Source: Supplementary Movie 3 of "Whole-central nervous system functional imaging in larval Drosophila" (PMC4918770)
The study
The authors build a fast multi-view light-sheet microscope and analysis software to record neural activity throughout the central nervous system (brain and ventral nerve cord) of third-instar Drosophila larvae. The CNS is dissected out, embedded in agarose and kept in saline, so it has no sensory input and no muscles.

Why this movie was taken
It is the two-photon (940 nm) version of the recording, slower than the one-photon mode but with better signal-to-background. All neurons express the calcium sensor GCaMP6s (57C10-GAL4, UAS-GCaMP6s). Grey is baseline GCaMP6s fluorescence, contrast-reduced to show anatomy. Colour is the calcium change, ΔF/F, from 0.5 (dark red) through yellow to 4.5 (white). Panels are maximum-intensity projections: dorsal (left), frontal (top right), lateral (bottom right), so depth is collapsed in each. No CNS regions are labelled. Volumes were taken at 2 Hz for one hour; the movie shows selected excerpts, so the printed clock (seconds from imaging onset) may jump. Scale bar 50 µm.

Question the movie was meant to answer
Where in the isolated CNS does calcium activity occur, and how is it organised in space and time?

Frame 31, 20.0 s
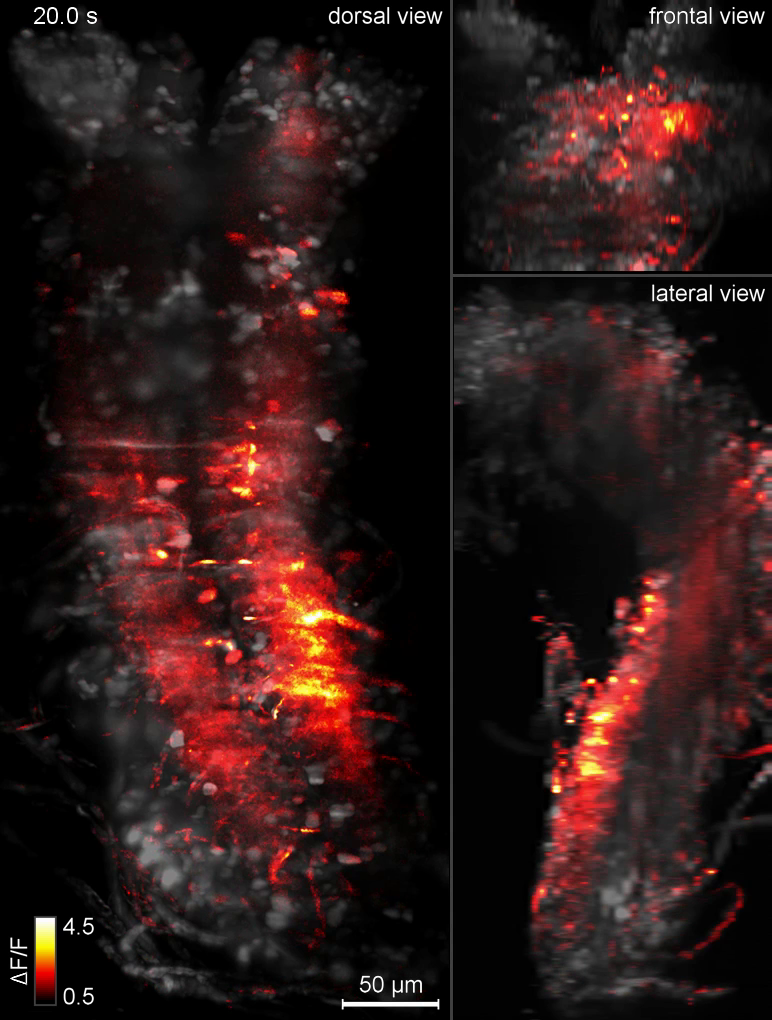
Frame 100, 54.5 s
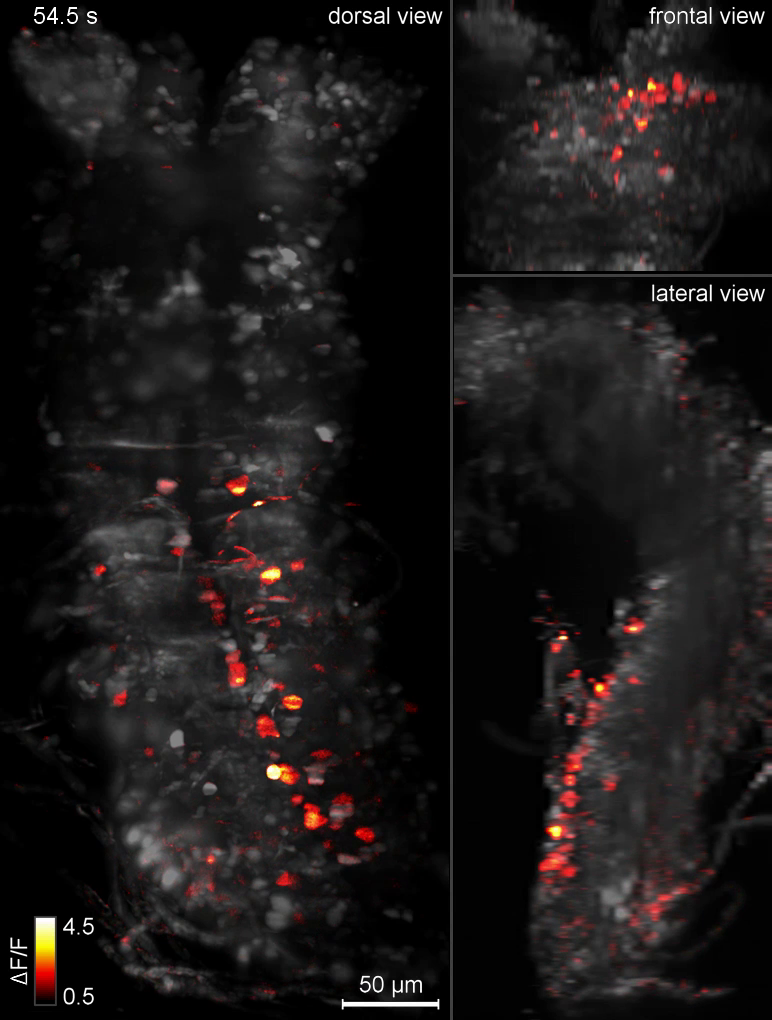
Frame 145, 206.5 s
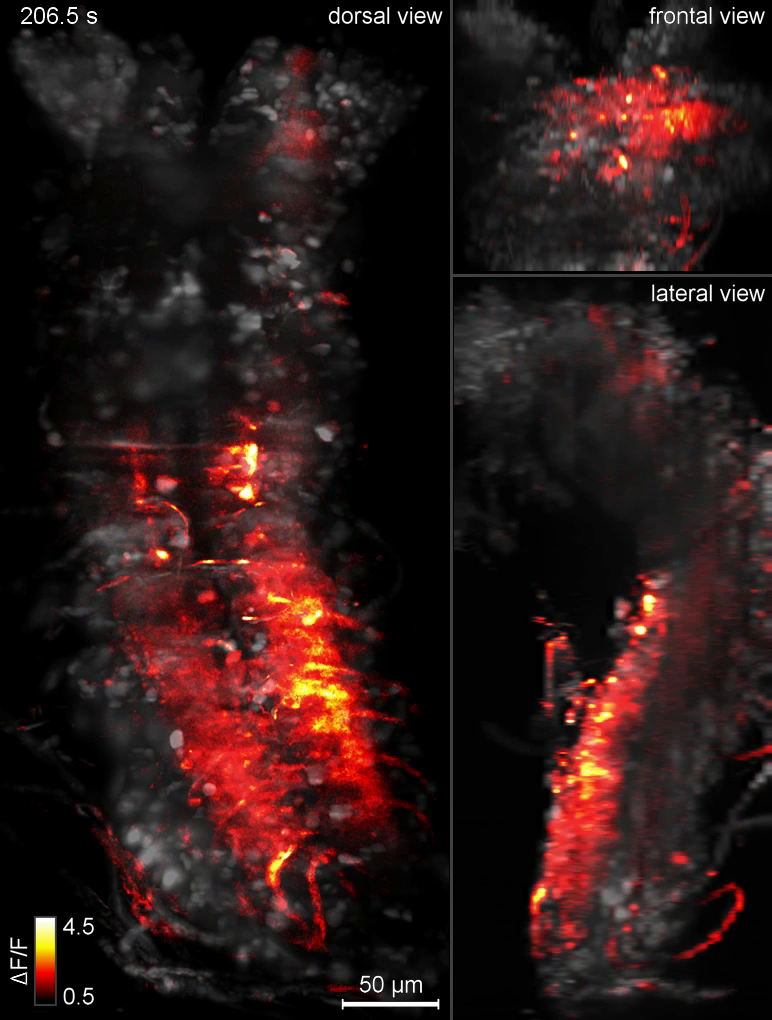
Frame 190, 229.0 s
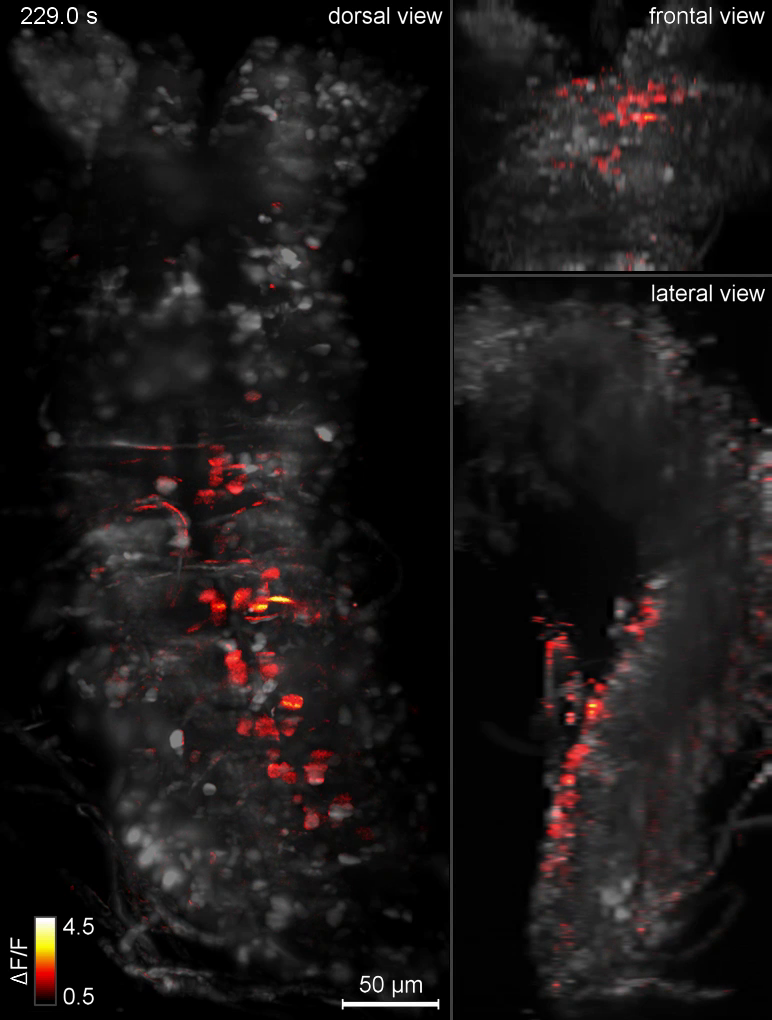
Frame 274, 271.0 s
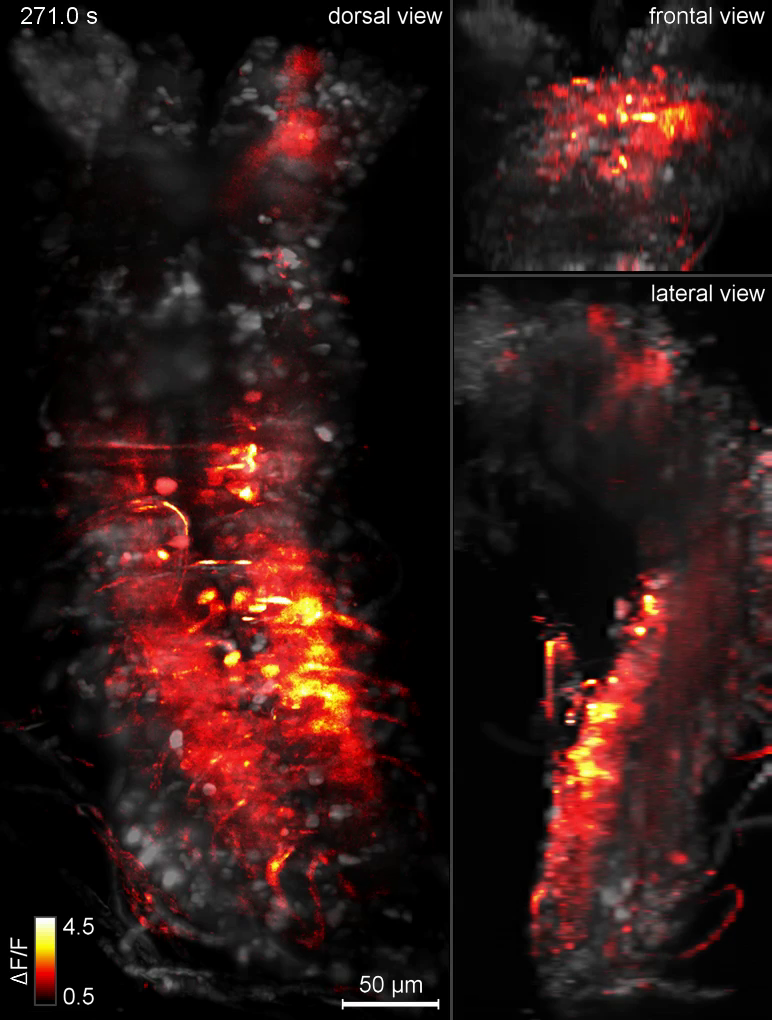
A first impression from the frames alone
One identifiable soma responds more strongly from bout to bout over about 16 minutes. Seen: this soma is near baseline in the first waves (20-21.5 s) and weak at 39.5-57.5 s and 203.5-229 s. It is moderate at 271-308.5 s, strong at 366.5-380 s and 690-702 s, and at the scale ceiling at 877.5-882 s and 963-987 s. It still falls to baseline between bouts (724.5, 847.5, 934.5 s), so this is not a creeping baseline. Nearby neuropil shows no comparable steady rise. Inference: a use-dependent gain in recruitment or excitability, or a slow neuromodulatory shift. Alternatives are gradual photodamage of this cell, drift bringing it into better focus, or a falling baseline F inflating ΔF/F. The notes treat its high signal at 1005 s only as a clearance problem, not as a trend across bouts.

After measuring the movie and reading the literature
Cell's growing response mostly reflects a falling baseline
One nerve cell in an isolated fly-larva nervous system seems to respond ever more strongly over 16 minutes, but the raw images show it was already bright in the first bouts and that most of the later growth comes from a darker starting level, not a higher peak.

The first reader's observation is genuine as a description of the coloured movie. The soma ahead of the curved neurite brightens in ΔF/F from bout to bout, ten bouts in all, reaching the display ceiling in the last two. The interpretation as growing excitability is not supported, though it cannot be wholly excluded.

ΔF/F is a ratio, and the same recording is published with its raw fluorescence (Movie 4). There the cell is not weak at the start: by 20 s it saturates the display. After correcting for clipping, its starting level before each bout falls from about 80-105 to 32 and then 23, while its peaks grow by about a third. The cleanest stretch is the uncut second half, bouts 6 to 10. There the starting level falls 3.3-fold and the raw peak does not rise, in the corrected core or in the never-clipped rim. Applying the authors' rule, a 10th percentile in a 35 s window, to that raw trace recreates the climb from 2.3 to 8.4; with one fixed baseline there is none.

Several results limit this. Over all ten bouts the raw peak does rise, and it relates to ΔF/F independently of the baseline; in the rim it carries about half the effect. A falling baseline is also not enough in itself: of 16 regions showing one, only two rise in ΔF/F, this soma and one midline neighbour. The claim is therefore about this cell, not about the recording.

Why the starting level falls is inferred. The soma decays over some 22-28 s, close to the length of the baseline window. At a fixed time after passing the same level it reads 55, 60, 53 and 54 in bouts 6 to 9, and 64 in bout 2. Leftover signal with a longer time to decay would explain this. Most early bouts follow cuts, so their gaps are unseen; early settling of resting calcium may add to it, as the CNS-wide two-photon baseline drops about 20% in five minutes. Fits with an assumed floor allow some quickening of decay.

Bleaching and in-plane drift do not explain it: raw peaks are kept, stable somas hold their level and shifts are about a pixel. Depth changes cannot be ruled out.

The paper gives the baseline rule and plots nine other cells wave by wave; I found no mention of this trend. That the choice of baseline alters conclusions is known (PMC8032960). No independent preparation could be matched, so replication is untested.

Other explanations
1. Genuine gain in this cell (use-dependent or neuromodulatory): for, raw peak +34%, or about 1.6-fold in the rim, between bouts 1-2 and 9-10; against, no raw-peak rise in bouts 6-10, where ΔF/F climbs most. Main cause 8%; contributor, mostly in bouts 1-6, about 40%.
2. Settling of resting calcium after imaging onset or dissection: for, about 80 at 5 s and slower clearance in bout 2, and a CNS-wide two-photon baseline drop of about 20% in the first 5 min (Supplementary Fig. 8); against, the fall here is 3.4-fold and continues past 900 s. Contributor 40%.
3. Bleaching: would lower peak and baseline together; raw peaks do not fall overall. Main cause under 5%.
4. Drift or focus: shifts about 1 px, stable somas steady; but depth is collapsed and template residuals are higher in bouts 1-3 and 10. Main cause about 7%.
5. Photodamage: untested; the cell reaches its darkest level late, which argues against overload. Under 5%.
6. Stronger bouts: field raw peaks flat. Under 5%.

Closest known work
Nearest opened: PMC8032960, where the choice of F0, including a sliding 8th percentile, strongly changes which calcium events count as significant. Same: baseline rule alters conclusions. Differs: rat data, event detection, no bout-to-bout trend. PMC4918770 (passages, figures, supplement opened): same recording, F0 rule and baseline decline; no discussion of this trend found. PMC10239822 (opened): modelled sodium-pump memory over tens of seconds in larval motor neurons; no 16-minute calcium trend. PMC4637366 (opened): isolated larval CNS imaging, variable baselines in motor neurons; no such trend in passages read. PMC9616794 (abstract only): interval-dependent motor memory in tadpoles. What is left as new is only the worked example in one cell.

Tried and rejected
Raw core mean: clips in every bout; replaced by fits to unclipped pixels and by never-clipped rim pixels. Shared-decay model: negative floor, so matched-lag readings used instead. Sliding-window test across cuts mixed excerpts; repeated on the uncut stretch only. General rule 'falling trough gives rising ΔF/F': rejected, 2 of 16 regions. The weak rank link between trough fall and ΔF/F trend across 34 regions (rho 0.35, p 0.045) uses regions that are not all separate cells. One-photon search by tenths of the movie: mixed neuropil and bouts, weak. Literature searches found no report of the trend. A check stopped part-way on a script error; its finished part is used and the rest was rerun in a check.

